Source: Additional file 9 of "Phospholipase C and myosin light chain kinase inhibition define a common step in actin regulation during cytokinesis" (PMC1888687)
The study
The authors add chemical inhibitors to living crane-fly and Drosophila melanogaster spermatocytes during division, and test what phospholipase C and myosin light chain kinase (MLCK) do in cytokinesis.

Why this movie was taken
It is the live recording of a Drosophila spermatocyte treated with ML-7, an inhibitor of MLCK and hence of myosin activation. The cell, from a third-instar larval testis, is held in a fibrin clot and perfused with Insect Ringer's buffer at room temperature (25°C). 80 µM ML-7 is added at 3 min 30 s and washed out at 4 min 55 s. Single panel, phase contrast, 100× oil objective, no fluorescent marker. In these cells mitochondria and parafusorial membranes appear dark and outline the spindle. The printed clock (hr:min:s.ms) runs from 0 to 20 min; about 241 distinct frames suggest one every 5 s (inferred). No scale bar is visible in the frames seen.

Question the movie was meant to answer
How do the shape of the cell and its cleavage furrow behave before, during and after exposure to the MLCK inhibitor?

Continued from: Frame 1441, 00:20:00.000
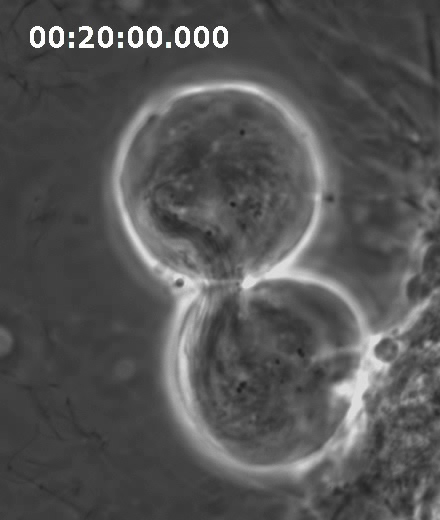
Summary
The spermatocyte divides by tightening an equatorial ring, which in other work is built of actin and myosin II and positioned by the spindle. MLCK can phosphorylate myosin light chains so that myosin pulls on actin. Before the drug (0:00 to 3:30) the furrow deepened slowly, narrowing the waist by a little over a tenth. It held for about 30 seconds in ML-7, then regressed steadily from 4:00 to 4:05 onward, mostly on the flank facing the tissue while the opposite notch grew shallower. By 5:10, just after washout, the cell was almost a smooth oval, with a shallow kink at one old furrow site. Ingression was visible again by about 6:20, first at that kink, and had passed its pre-drug depth by 8:45. The waist narrowed to about half the broader half's width by 12:30 and to under a quarter by 18:20, then held until 20:00. Mitochondrial and membrane strands spanned the equator whenever focus allowed, splaying as the furrow relaxed and gathering as it closed. The daughters rounded up but stayed connected, so complete cytokinesis was not seen.

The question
The movie answers the question about shape clearly. The furrow ingresses before ML-7 (0:00 to 3:05), is still held early in exposure (3:40), regresses during it (4:40, 4:50) and is nearly gone at 5:10. It returns after washout (7:30 to 18:20). The furrow therefore regresses, which goes beyond a stall, and the effect is reversible.

It answers only partly whether MLCK is the cause. The timing fits a continuing need for myosin activation, but ML-7 can inhibit other kinases, myosin is unlabelled, and this is one cell without a mock perfusion. Tissue also closed onto the near pole just as the regression began, and focus was lost at both solution changes. In a companion recording, a spermatocyte perfused with NEM went through a similar loss of focus and kept its furrow, so a solution change alone need not flatten one, although NEM may itself lock the ring.

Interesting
1. The furrow yielded unevenly and returned at its old position. The notch away from the tissue became shallow but never quite vanished, and ingression resumed there first. A ring remnant or lasting equatorial signal may have survived (moderately sure). Imaging tagged myosin light chain, anillin and a RhoA reporter through a similar pulse would test this.

2. The far half repeatedly flattened, bulged with clear cytoplasm and re-rounded during closure. Polar cortex may yield locally to pressure, acting as a relief valve (the shape changes are clear, the cause is uncertain). Imaging cortical actin and myosin, or softening one pole with a laser, could test it, with ML-7 showing whether bulging needs contraction.

3. The waist narrowed quickly after 15:50, slowed as it filled with the spindle bundle, and stopped from about 18:20. The halt may be resistance from the bundle or an arrest as a ring canal (low confidence for both). Longer imaging with a ring-canal marker would test arrest, and cutting the bundle with a laser would test resistance. A small body beside the older notch, there since before the drug, slid into it as closure ended; tracking beads on the surface would show whether cortex flows toward the ring.

